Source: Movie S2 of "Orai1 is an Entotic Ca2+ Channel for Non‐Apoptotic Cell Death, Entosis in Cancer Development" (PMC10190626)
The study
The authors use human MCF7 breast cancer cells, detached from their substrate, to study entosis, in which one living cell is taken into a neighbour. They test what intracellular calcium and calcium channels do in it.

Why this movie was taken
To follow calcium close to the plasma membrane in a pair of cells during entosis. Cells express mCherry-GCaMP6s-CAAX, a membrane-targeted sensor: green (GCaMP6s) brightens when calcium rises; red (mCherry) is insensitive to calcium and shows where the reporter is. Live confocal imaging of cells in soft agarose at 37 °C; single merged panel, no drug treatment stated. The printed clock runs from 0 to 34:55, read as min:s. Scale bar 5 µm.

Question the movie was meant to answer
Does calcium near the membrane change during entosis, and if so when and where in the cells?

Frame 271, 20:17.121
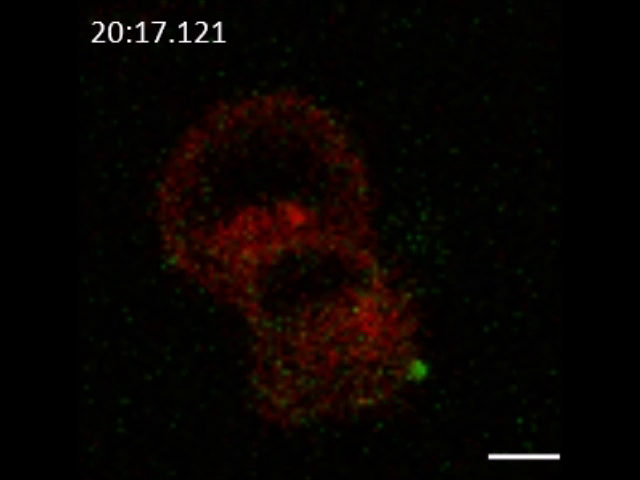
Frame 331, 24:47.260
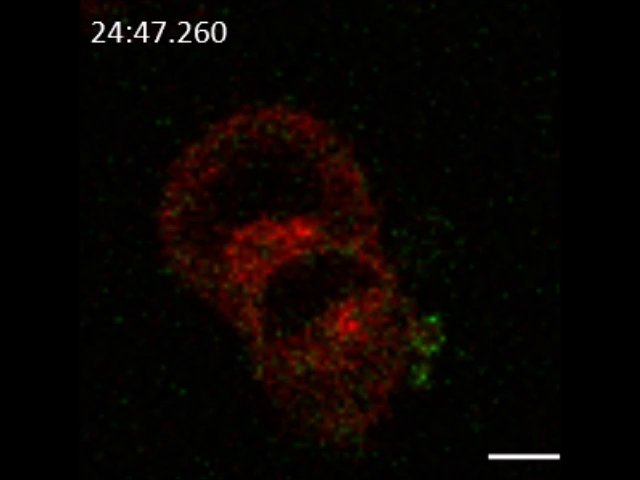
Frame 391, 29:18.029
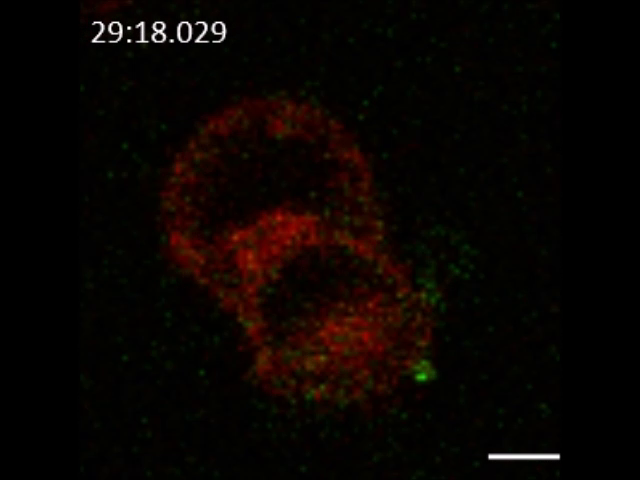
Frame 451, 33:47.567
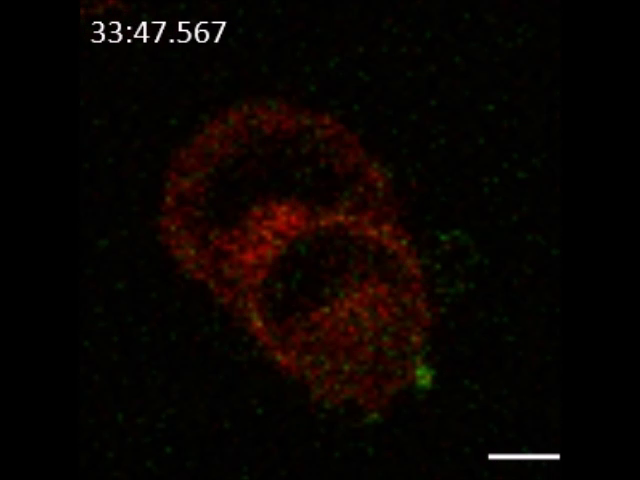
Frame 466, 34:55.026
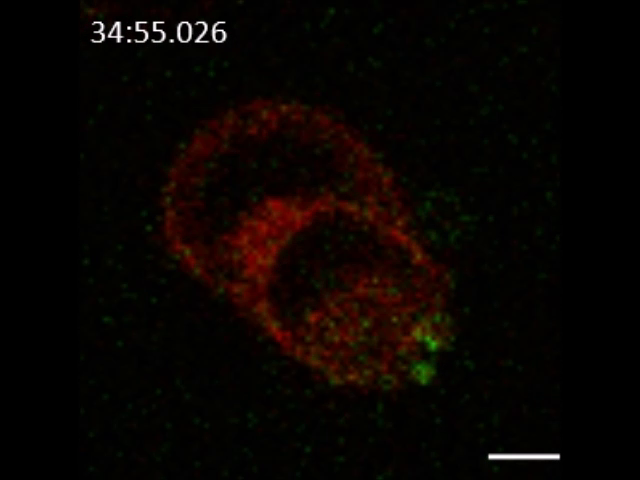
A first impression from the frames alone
Bulges on the invader carry more GCaMP6s than its own body, some of them lighting for only one sample. Seen: GCaMP6s bodies about 2-3 µm wide that also carry mCherry appear on the flank at 24:20-24:47, 29:31-32:13 and 34:01-34:55. A ring lights in the rear lobe at 26:22, with small patches still at the rear edge at 26:49, and brief patches appear at 29:58 and 30:52. The cell body shows no general rise. Established: expanding blebs in other carcinoma cells can have locally raised calcium (PMC7817837), and invading entotic cells bleb (PMC4091095). Inference: the invader may use calcium signals confined to blebs rather than cell-wide spikes, so the two partners would use calcium in different spatial modes. Signals are weak, and folded membrane or focus could add to them.

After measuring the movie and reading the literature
Late flank bulges show locally high calcium signal
In one filmed pair, as one cancer cell sinks into its neighbour, three bulge episodes at one place on its exposed flank light up with a calcium reporter while the rest of that cell stays dim.

During entosis one cell is squeezed into its neighbour. The authors used this film for calcium spikes of the engulfing cell. The first reader noticed that late bulges of the invader are greener than its body.

The decisive tests cannot be run: there is no calcium-insensitive green control, no z-stack, no separate label for the two cells, and no Orai1 or STIM1 loss in the invader. Cause and ownership are therefore inferred. This is one pair.

The signal itself is real. The film has 156 distinct samples. I found bulges from the red channel alone. All 3 multi-sample bulge episodes on the right flank from about 24:07 have green/red ratios of 0.94-1.39; 0 of 3 earlier ones exceed 0.35, although one single-sample detection at 22:46 does. The invader's body (0.17) and free rim (about 0.3) do not rise, and host spikes reach 1.0-1.6. Green collapses at 25:14 and 32:54 with red nearly steady, which folding or focus would not give.

Several results narrow the claim. Elsewhere on the cell, 0 of 8 late multi-sample bulges average above 0.8, with only single bright samples at the rear. So this belongs to one flank site, not to blebs in general. Large early flank bulges number only 3 samples. Green does not precede red. One track lasts about 5 min, longer than the 2 min bleb cycle of MCF10A invaders. Flank green also bumped during the one host spike that overlapped a bulge. A fixed green spot and a faint green ring lie beside the site.

The likeliest explanation is calcium confined to attached blebs, about 55%. This is established in DLD1 cells through STIM-Orai1 (PMC7817837). Leaky or shed bleb material (25%) and a bulging host lip (20%) remain open.

The broader idea, that the partners use different spatial modes of calcium, is not supported. Movie 3 shows an invader with cell-wide spikes and no isolated bulge signal, Fig. 2G reports rear-biased spikes, and Movie 1's rear bulge is not raised.

The paper reports rear-biased calcium and late rear Orai1 in invaders. Fig. 2F uses only the first 24 s of this pair; Figs 2E and 3F plot cell traces, not bulges. I found no paper on bleb calcium in entosis in two searches. What is left as new is a single sighting of a known behaviour in a new setting.

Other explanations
1. Leaky, ruptured or shed bleb material containing outside calcium (about 25%). For: ratios of 2.1-2.4; fixed spot at 2-2.5 and green ring next to the same flank site. Against: green disappears within one sample and returns in a new bulge. Rupture with repair is not excluded.
2. The host's lip makes the bulges (about 20% as owner; still local calcium). For: site near the host-invader margin and moving down with engulfment; during the only host spike that coincides with a flank bulge (30:25), flank green goes 18→26→12, as a host-owned bulge could, although it then climbs to 35 with the host at baseline. Against: the first episode lies below the lip; bulges sit outside the bright double rim. At 9 earlier host spikes the flank circle did not brighten, but mostly no bulge was there, so this is weak.
3. Folding, thickness, focus or drift (under 5%): should change both colours.
4. Spillover from the green ring (under 5%): ring about 4-6 units, bulges 20-41; at 32:54-33:48 the flank reads 0-4.
5. Noise, scaling or duplicated frames (under 2%): unique samples, stable background.
6. Endomembrane mCherry lowering the body ratio: true of the body, but the free rim is also only 0.25-0.33.

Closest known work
PMC7817837 (opened) is nearest: DLD1 blebs show raised GCaMP6s and GCaMP6s-CAAX in expansion, falling in retraction, body constant, STIM-Orai1 dependent. Same: bleb-local rise, quiet body, same kind of sensor. Differs: not entosis; tied to expansion, an order this movie cannot show; here most bulges are dim.
PMC13083957 (opened in passages): bleb calcium and CaMKII drive expansion, also Walker256 leading-edge blebs; no entosis in passages returned.
PMC4091095 (opened): entotic MCF10A invaders bleb, cycle about 2 min; no calcium imaging found.
PMC10190626 (source, opened): rear-biased calcium and late rear Orai1; no bulge-level signal found.
PMC7007555 (abstract in search only): bleb-driven migration under load needs extracellular calcium in Dictyostelium.
Left as new: the sighting in one entotic pair, at one flank site.

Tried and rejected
Persistent green spot as a bulge: rejected, fixed and bright for 25 min. One-sample flashes as the main phenomenon: rejected. Edge geometry: rejected, other bulges and the free rim stay low. Green-ring spillover: too weak. All late blebs bright: rejected, 0 of 8 elsewhere. Green leading red: rejected, best lag zero. Ownership from host-spike timing: inconclusive. Repeat in Movie 3: rejected; the same measurement does detect its spikes. Movie 1 as a negative control: different reporter and too coarse.

